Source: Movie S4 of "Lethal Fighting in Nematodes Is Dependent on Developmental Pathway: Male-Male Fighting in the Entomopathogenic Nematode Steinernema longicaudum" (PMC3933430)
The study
The authors place adult worms together in hanging drops of wax moth (Galleria mellonella) haemolymph, watch them under a compound microscope and record their condition later. They compare males with different developmental histories (through the infective juvenile stage or not) and different social surroundings.

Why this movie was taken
It is one of four example clips of two adult males sharing a drop. No genetic modification, drug or fluorescent marker is mentioned; this appears to be plain transmitted light, with worms dark on a yellow-brown field. Single panel. Males carry hardened copulatory spicules at the tail end. Unless stated otherwise, males in the study developed from infective juveniles and were reared alone; the caption does not confirm this for this pair. The dark clumps in the drop are not identified. Frame interval, total duration and scale are not given, and no clock is printed in the frames shown.

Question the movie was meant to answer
How do two males behave when they share a drop, what contact do they make, if any, and how does each one move over the clip?

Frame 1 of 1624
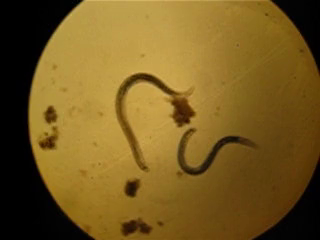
Two adult *Steinernema longicaudum* males share a drop of wax moth haemolymph, a stand-in for the insect cadaver where this species matures and mates. Each is a pressurised tube: longitudinal body-wall muscles on the dorsal and ventral sides contract alternately against internal fluid and an elastic cuticle, throwing the body into bends. In *Steinernema* mating, the male coils his tail around a female, probes for the vulva and inserts his paired spicules. With no female visible here, the experiment asks whether males ignore each other, touch in passing, or turn that muscular, spicule-bearing tail on a rival.

At the start the males are close but not visibly in contact. Both hold strong body bends, one a broad hook and the other an S, consistent with active muscle, though a single frame cannot show movement. The pale, tapering ends are probably heads, where the pharynx lies ahead of the darker intestine; the blunter opposite ends would then be tails, one of them curled as male tails commonly are. Spicules cannot be resolved with confidence. One male's pale end lies against a dark clump and the other's curled end lies near it; the clump may be aggregated haemocytes or host debris. Neither male shows obvious damage at this resolution.

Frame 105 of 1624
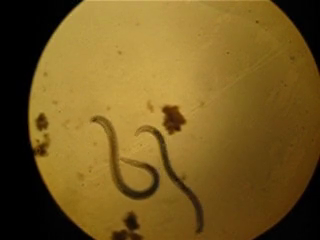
Both males are vigorously active and touch repeatedly, although neither has yet held the other. The paler male rolls its blunt tail into a tight coil before any contact. The first meeting is then between the rear ends: the darker male's tail tip lies against the paler male's rear for a few frames, and neither wraps the other. The paler tail coils again beside the rival's front end, where the darker male's pale, tapered head crosses it, and opens without closing around a body. That head later meets the rival's mid-body. By now the two lie apart, the paler male's head folded back against its own trunk.

Strong bending by one-sided body-wall muscle contraction could explain much of this. The tighter tail curl also resembles the flexion *Steinernema* males use to wrap a female, so the male may be searching for something to grip. Its first coil precedes contact, so touch is not needed to start one, though chemical cues from the neighbour could. Chance collision between thrashing worms remains possible, and some crossings may be at different depths. No spicule use or injury is visible, and both males still bend freely.

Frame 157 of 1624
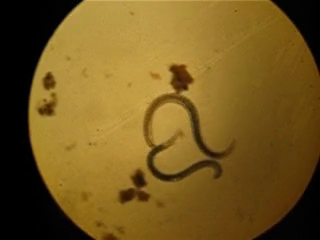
Now the darker male makes the tail coil, so this posture is not particular to one animal. Its tail, straight at first, winds into a tight spiral just as its head meets the rival's front end. The spiral holds closed on itself after the heads part and while the males' mid-bodies press together, then loosens to an open hook. Sustained contraction along one side of the tail, probably ventral as in mating males, would produce it. Because the coil persists with nothing inside it, touch at the tail itself is not needed; head contact or chemical cues might prompt it, or it may be a recurring posture.

The paler male keeps bending and sweeps around until the pair lie roughly head to tail. Its tail now meets the rival just behind the head, while its own front end lies beside the rival's opened tail. This puts each tail within reach of a body to grip, but neither has wrapped the other, and no spicule use or injury is visible.

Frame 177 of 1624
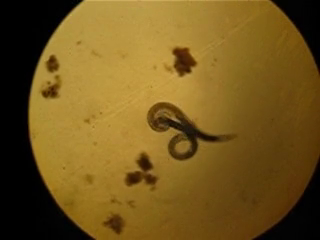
The paler male has turned tail contact into a hold, wrapping its tail around the darker male's front end. The tail first lies just behind the rival's head, then hooks and tightens into a spiral with the head region caught inside; at one point the rival's head tip projects through the far side. The coil stays closed afterwards, while the paler male's own front end straightens from a hook. Unlike the earlier empty coils, this looks like the grip a male uses on a female, probably sustained by one-sided tail muscle contraction reinforced by touch. That could serve an attack or be misdirected mating; spicule use cannot be resolved.

The darker male remains mobile behind the grip. Its free tail sweeps across, its trunk is drawn alongside the holder's, and its rear winds into a ring beside the pair. This may be struggling or an attempt to grip back, but the ring encloses no body. No injury is visible.

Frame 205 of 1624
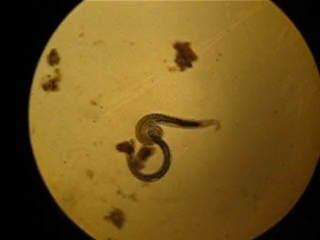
The paler male keeps its grip through the rival's most forceful movements so far, so this is a sustained hold rather than a passing entanglement. Its tail spiral stays closed around the darker male's front end while its own head and trunk swing widely and back again. The tail muscles therefore appear to hold a contraction while the front of the body bends freely, though some of that swing may be the captive pulling on it.

The darker male first tightens its rear ring beside the pair, then flings its tail out across the holder. The ring unwinds into a nearly straight body and then bends the other way into a broad arc, whose tail end reaches the dark clumps and apparently shifts them. These reversals suggest alternating dorsal and ventral contraction and favour struggling over gripping back. The captive is neither freed nor paralysed. Spicule use remains unresolved, so attack and misdirected mating are both still possible, and no injury is visible.

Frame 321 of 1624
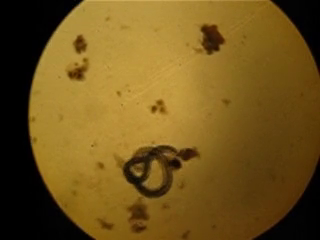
The paler male keeps its tail hold through most of this interval while its own body pivots around it, but by the end the grip can no longer be confirmed. Its spiral stays closed on the darker male's front end as its head sweeps around to the opposite side. The spiral's outer turn then widens, and the pair becomes two overlapping loops in which no tight coil is clear. The tail muscles may be relaxing or being forced open by the captive, though overlap could also hide a remaining hold.

The darker male is still strong. It first lays its tail across the holder's spiral, then flings it away and closes it in a coil around a loose clump. It draws into a dark knot against the grip, throws its rear out nearly straight, arches it over the holder and finally coils the tail around nothing. Straightening suits struggling. The sweep across the spiral could be an attempted counter-grip, yet the only thing enclosed is debris, so the clasp is not specific to a rival. The locked pair also shifts through the drop, leaving one clump behind and carrying another, probably moved by their combined thrashing. No spicule use or injury is visible.

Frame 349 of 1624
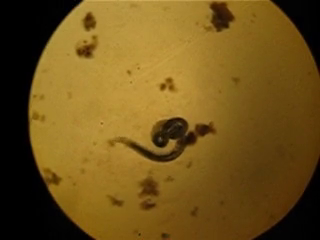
The two males are still joined, so the looser overlap of the last note was probably not a release. The paler male's body runs from its free head into a compact knot beside the dark clumps, where its tail appears to remain wrapped around the rival's front end, although overlapping bodies hide the exact contact.

The holder's trunk opens quickly from a closed loop into a shallow arc, then changes little except for a late bend at the head tip. Its front body muscles thus keep working independently of the tail.

The darker male's rear first pulls clear of the holder's trunk, then progressively tightens into a small hook pressed against the knot. Its coil encloses no obvious body, which weakens the counter-grip idea; strong one-sided contraction while straining against the hold is more likely. Tightening shows that it is not limp, but its sweeping thrashes have given way to a cramped posture. Whether this is fatigue, restraint or injury cannot be told, and spicules remain unresolved.

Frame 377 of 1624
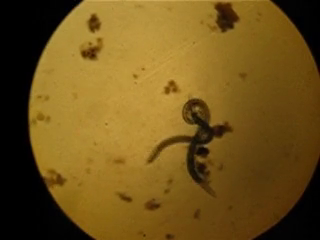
The captive is still fighting from within the hold. As the knot loosens late in the interval, the paler male's tail shows as a closed ring around the dark front end of its rival, so the grip is intact. A blunt length of body breaks out beside it, almost straight at first and then arching within a few frames. Because the captive's front end lies inside the ring, this free end is probably its tail: the rear hook has unwound, but the head has not slipped out. This active straightening and rebending argues against exhaustion as the cause of the earlier cramped posture.

The paler male keeps its tail closed while its front bends deeply, swings toward a clump and curls around it, then straightens and draws that clump alongside its trunk. A bend passing along the front body, or reaction to the captive's pull, could explain this; the clump's displacement is probably incidental. Tail and front muscles thus still work independently. Spicules and injury remain unresolved.

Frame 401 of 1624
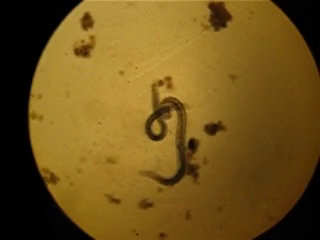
The paler male's tail hold persists, and the captive answers by doubling its free body back toward it. As the bodies separate, the holder's trunk is seen to arch over into its tail, which hooks around the front end of the darker male. A fine point beyond the arch late on is probably the captive's head tip, showing that the head is still held and that the free blunt end is its tail.

That free end curls progressively into a loop, crosses the captive's own body beside the grip, then emerges and extends beyond it. Sustained one-sided contraction fits, perhaps as leverage against the hold; a counter-grip is possible, but the loop encloses no rival body.

The holder's front straightens, then bends from the head back along the trunk, while its tail stays hooked. Spicules and injury remain unresolved.

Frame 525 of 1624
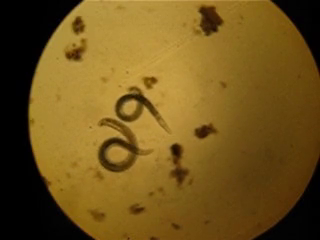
The hold has ended: the paler male's tail no longer encloses its rival, and the two now lie side by side. The captive first folds into a compact knot inside the holder's arched rear, then opens into a broad loop with its head end still in the curled tail. Its pale, tapered head comes to project beyond that hook, which stays around the front of its body until about frame 487. Three frames later the hook is open and empty, merely touching the freed body. The release is therefore abrupt, after a grip of roughly 320 frames, a fifth of the clip. Twisting leverage may have pulled the head free, relaxation of the holder's tail muscles may have released it, or both.

The freed male is not paralysed, because its tail winds at once into a tight spiral and then loosens into a ring. Its front stays fairly straight from release to the end of the interval, which could mean weakness there or simply no bend at that moment. The other male curls its trunk into a loop, so it too remains vigorous. Fine lines inside its blunt tail could be spicules, but none visibly protrudes, and no wound is evident.

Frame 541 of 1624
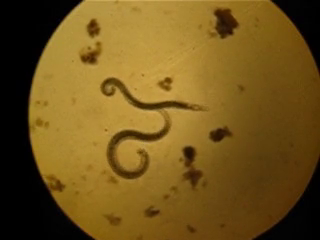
The freed male can still work its whole body, including the front that had been held. It unrolls its ring within a few frames into a long S, and its front, nearly straight at first, curves one way and then the other just behind the head. This answers the doubt in the last note: the front muscles still contract on both sides, so the hold has left no obvious paralysis. Its tail winds into a tight, empty coil with no rival touching it, further evidence that coiling does not need tail contact; residual arousal or chemical cues could sustain it.

The former holder renews contact, but with its head. As its front bends progressively toward the rival, its head reaches and then overlaps the mid-body, perhaps by chance or at another depth. Meanwhile its tail draws inside its own loop, which opens into a hook facing away from the rival, so no new grip is under way. The tail tip looks ragged, but protruding spicules cannot be distinguished from adhering debris.

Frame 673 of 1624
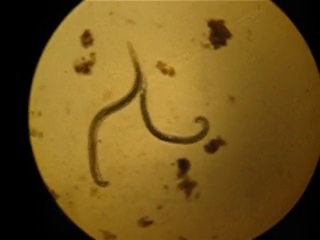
The males stay in contact but do not grip each other: their encounters are now mostly between heads and front bodies, with one brief tail contact. The freed male has turned almost end for end. As it turns, its tail tip rests against the former holder's mid-body for a few frames, without wrapping it, while the heads meet and cross. The heads then part, lie side by side and separate again, until the freed male's head end rests against the former holder's front body. Such repeated meetings could reflect mutual chemical or touch sensing, though confinement in a small drop could also cause them.

The freed male's tail coils tightly beforehand, is nearly straight during that contact, then coils again away from the rival and loosens to a hook, always empty. It therefore retains the tail flexion a grip requires, but touching the rival does not trigger it. It holds one posture briefly, then opens its trunk, so this looks like a pause rather than paralysis.

The former holder extends into long, shallow bends, its tail hooked only near the tip, suggesting that its gripping contraction has relaxed. Pale lines inside that tail may be retracted spicules; no use or wound is visible.

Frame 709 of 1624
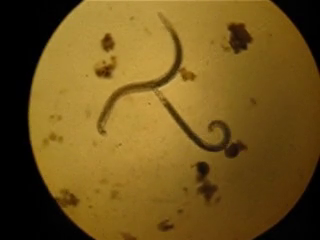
The former holder now moves forward, while the freed male bends largely in place. The former holder's head swings over the rival without meeting it, the bend passes back along its trunk and an opposite bend forms behind the head. Its whole body advances headward relative to the clumps, with the tail hooked only at the tip. In other nematodes, such head-to-tail waves come from motor circuits alternating dorsal and ventral muscle contraction; the same probably applies here. This looks like travel or searching rather than an attempt to grip.

The freed male first separates, as its tight tail spiral widens into a whole-body loop. Its tail crosses its own body just behind the head but does not clasp it, so contact with a body alone does not trigger a lasting grip here. It then unrolls, straightening its front and recurling its tail around nothing, beside a clump. Its head ends against the rival's mid-body, perhaps sensing it or simply met by chance. No spicule use or weakness is visible.

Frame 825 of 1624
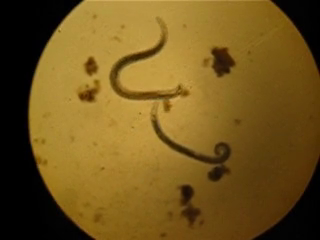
The two males have diverged in activity: the former holder keeps bending and brings its tail back to its rival, while the freed male has become nearly still. After briefly bending its front and tightening its tail into an empty spiral, the freed male holds almost that same posture, with only slight changes near the head. Tonic contraction along one side could maintain the spiral, so it is not limp. Whether this is rest, fatigue, a response to the rival or delayed harm from the hold cannot be told, but the earlier impression of full recovery is now less secure.

The former holder swings its front in alternating bends with little net travel, so its advance was short-lived. Its tail tip then comes up against the rival just behind the head, the region it had gripped, and stays there for about ten frames. From that contact the tail winds into a tight coil, but beside the neck rather than around it, and unrolls across the head tip. This looks like renewed tail probing in which touch leads to coiling but the grip misses, though chance contact is possible. Fine forked lines at the tail tip could be exposed spicules or debris from the clump there; no piercing is visible.

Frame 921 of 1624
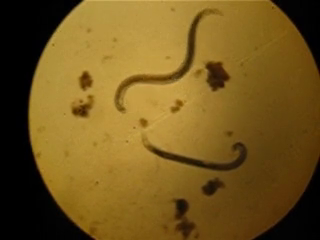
The freed male makes its last clear movement before settling, while the former holder thrashes through whole-body bends. The freed male holds its tail spiral for much of the interval, then unwinds it within about ten frames. Its trunk straightens and even bows slightly the other way, after which the trunk returns and the tail curves back into a wider, open hook. Fluid stirred by the rival is an unlikely cause of the uncoiling, because the clump beside its tail stays put. Release of tonic contraction could straighten it, and the reversed trunk bend hints that muscle on the opposite side acted too. It is therefore not paralysed at that moment. Fatigue, quiescence or delayed harm remain possible.

The former holder's tail sweeps past the rival's front body, winds into a tight spiral near its head without enclosing it, and later reaches the head tip before swinging away. The freed male does not withdraw; its tail was already re-curving before that touch. These approaches could be renewed probing or by-products of thrashing, because the holder's trunk also closes into a loop and reopens with no rival inside.

The forked lines at the former holder's tail tip are gone once the tail leaves a small clump behind, so they may have been debris, although retracted spicules are not excluded.

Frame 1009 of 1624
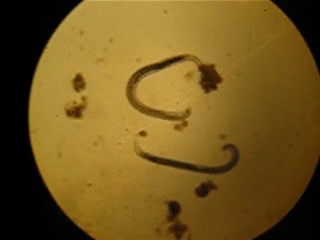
The freed male has now stopped moving altogether, while the former holder keeps cycling its muscles. Over the whole interval the freed male keeps its straight trunk and open tail hook; its small displacement matches that of the clumps, so it is not travelling. Even when the rival's tail passes close to its head and a small clump there is displaced, it does not visibly recoil. Its uncoiling has therefore been followed by immobility. The hook needs no active contraction, since a male tail may rest curved. Quiescence, exhaustion, paralysis and delayed injury all remain possible; stillness alone does not show death.

The former holder moves its tail away from the rival's head, winds it gradually into an empty spiral, partly opens it, winds it again and then unrolls it quickly to a tip hook. Meanwhile its front straightens, hooks back and finally bends over until the head reaches a large clump. Front and tail muscles again work independently. Repeated coiling clear of the rival favours a recurring posture, or lingering arousal, over a directed grip. No spicule use or wound is visible.

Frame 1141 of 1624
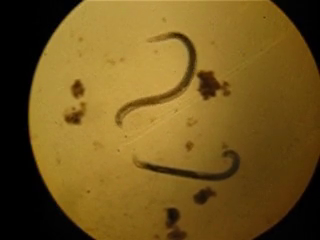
The freed male remains immobile, while the former holder swims headward and turns its bending away from its rival. The freed male keeps its straight trunk and open tail hook. Its slight tilt and flattening at the front are no more than fluid stirred by the other worm could cause, since a small clump beside its head is carried much farther. Persistence makes a brief pause less likely, but quiescence, exhaustion, paralysis and death still cannot be separated.

The former holder first closes into a loop, its tail meeting its own front end, then reopens without clasping it. Its tail winds into an empty spiral near the rival's head and soon straightens as the body extends past a large clump. The front then bends one way, the other and back, consistent with alternating dorsal and ventral contraction. No renewed grip follows, so pursuit of the still rival is not evident. Pale lines within its tail may be retracted spicules; none is seen in use.

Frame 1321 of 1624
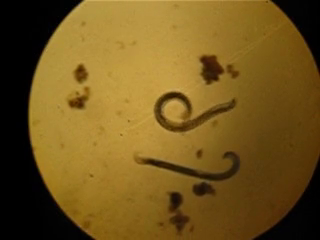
The freed male remains inert even when touched, while the former holder keeps cycling its muscles and brings first its head, then its tail, onto its rival. Its head meets the still male's rear trunk, slides along it into the tail hook and draws back. Its tail then swings down onto the rival's mid-body and passes tailward along it for about ten frames. Through both contacts the freed male's trunk and hook hold their shape, with only a slight flexing under the push. It is tilted and pressed toward a dark clump, probably pushed or moved by stirred fluid. This lack of response makes ordinary rest less likely, but deep quiescence, paralysis and death remain indistinguishable, and the hold is only a possible cause.

The former holder first winds its rear into an empty spiral and unrolls it before these contacts. Afterwards its tail does not wrap the rival; it withdraws into an open hook and straightens while its front curls into a ring. Thus strong bending shifts from tail to front, and renewed contact yields no visible grip or spicule use. The still rival may no longer provide the cues for holding, or contact was accidental.

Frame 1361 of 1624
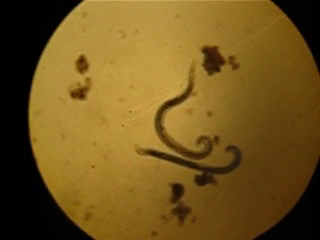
The former holder again coils its tail strongly without using it on its rival, and this time the coil meets its own head. Its front ring opens into a hook while its rear bends one way and then the other. The whole body then closes into a loop, with head and tail overlapping inside it. The tail tightens into a spiral across its own head region, but the head soon extends freely toward a large clump, leaving the spiral empty and then slightly looser. This may be a brief self-contact response or simple overlap; either way, no lasting grip follows.

By the end its trunk lies close against the rival's mid-body, but with the outside of the bend. The inner, probably ventral, gripping face is turned away, which argues against an attempted hold.

The freed male keeps the same trunk and tail hook throughout, shifting only with the clumps. Continued unresponsiveness fits paralysis, death or deep quiescence, which shape alone cannot separate.

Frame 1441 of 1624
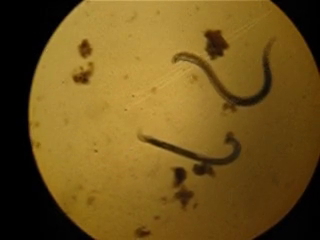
The former holder now swims away from its rival, and its tail contact again fails to become a grip. Its empty spiral unwinds quickly, laying the tail across the still male's rear trunk, but the tail stays nearly straight and soon lifts clear. The body then bends one way, reverses completely and returns to almost its earlier S shape, farther headward past the large clump. This full cycle of opposite bends, with net progress, is what alternating dorsal and ventral contraction would produce, so it looks like locomotion rather than thrashing in place. Midway the tail sweeps past the rival's head and on to the tip of its tail hook, then curls around nothing and reopens. Pale lines inside the tail are probably retracted spicules; none visibly protrudes.

The freed male neither bends nor recoils at the touch. It moves only with the clumps, and when the passing tail pushes a small one against its hooked tail there is still no response. This extends the evidence for paralysis, death or deep quiescence without separating them.

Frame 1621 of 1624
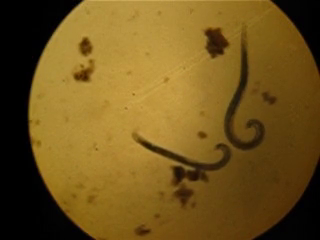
The former holder ends the clip vigorous and still repeatedly in tail contact with its rival, yet it does not re-form a grip. Its straightened tail tip first meets the still male's mid-trunk and moves headward along it to just behind the head, then lifts away and curls around nothing. In *C. elegans*, males scan a mate with the tail in contact and curl it to turn at her ends (PMC8374539), so this could be a similar search, or simply the sweep of a bending body. Its body swings around until its rear lies along the outside of the rival's tail hook, bends the opposite way across that hook, straightens, and finally winds into an empty coil with its outer curve toward the rival. Alternating dorsal and ventral contraction therefore persists, but its headward progress did not continue. Fine projections at the tail tip midway could be spicules or debris; no piercing is visible.

The freed male makes no clear response to this contact. Its hook persists, and its slight shift and gentle front curve are probably passive, since an adjoining clump is pushed along too. One male thus finishes active and the other inert after a prolonged hold, consistent with harm from it, but neither cause nor death is established.

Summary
Each *Steinernema* male is a pressurised tube, bent by body-wall muscles working against internal fluid and cuticle. His tail can also curl tightly, as it does when mating males grip females. Both males began vigorous, and by frame 157 each had coiled his tail around nothing. From about frame 166 the paler male wrapped his tail around the darker male's front end. He kept this hold, apparently unbroken though partly hidden by overlap around 304–361, until about 487, his front bending freely while the captive thrashed, straightened and recoiled. Release was abrupt, within about three frames. The freed male bent his whole body at 541 and met the other head to head by 673, but was nearly still from about 750. His last clear movement was a quick uncoiling and re-curving of the tail around 868–907; from about 921 he was immobile and did not visibly respond to touch. The former holder kept bending, with brief headward travel, to frame 1621. His tail touched the rival repeatedly but never re-formed a grip.

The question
The movie answers this partly. It clearly shows that contact went beyond collision: one male held the other's front end in his tail for roughly 320 frames, a fifth of the clip. The captive fought, came free and moved fully (541), then became inert (about 921–1621) while the holder stayed active. The males can be followed continuously after release, so the inert one is the one that was held. The grip and its outcome are consistent with injurious fighting, but spicule use, wounding and death were never resolved. Misdirected mating remains possible, and one pair without a solitary control cannot show that the hold caused the immobility. A companion clip in the same set (Movie S2) also shows a tail wrap on the front end, but its caption says that victim almost ceased moving while still held.

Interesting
1. The held male moved strongly after release, then declined (frames 541–921). This could mean delayed damage, for instance to the front nervous system or cuticle, or exhaustion. The sequence is fairly certain, its cause is not. Test: compare held, unheld and solitary males, with later touch tests, vital dye and histology of the held region.

2. Both males repeatedly coiled their tails around nothing, including before first contact and away from the rival (13, 541, 973), and the captive once closed his around debris (226). Tail touch is therefore not required, and a rival is not the only thing clasped; arousal, chemical cues or a spontaneous motor pattern could drive it. In *C. elegans*, exogenous serotonin induces ventral tail curling in males (PMC8374539). I am confident of the coiling, but not the trigger. Test: score coiling in males alone, in male- or female-conditioned haemolymph, and with a rival.

3. The former holder touched the nearly still, then inert, male repeatedly without gripping him (790–1621), once moving his tail tip along the trunk toward the head (1465–1477). Gripping may need a moving target, or his motivation had fallen. The absence of a visible grip is fairly secure, the reason speculative. Test: offer fresh and previous holders active, anaesthetised or dead males.

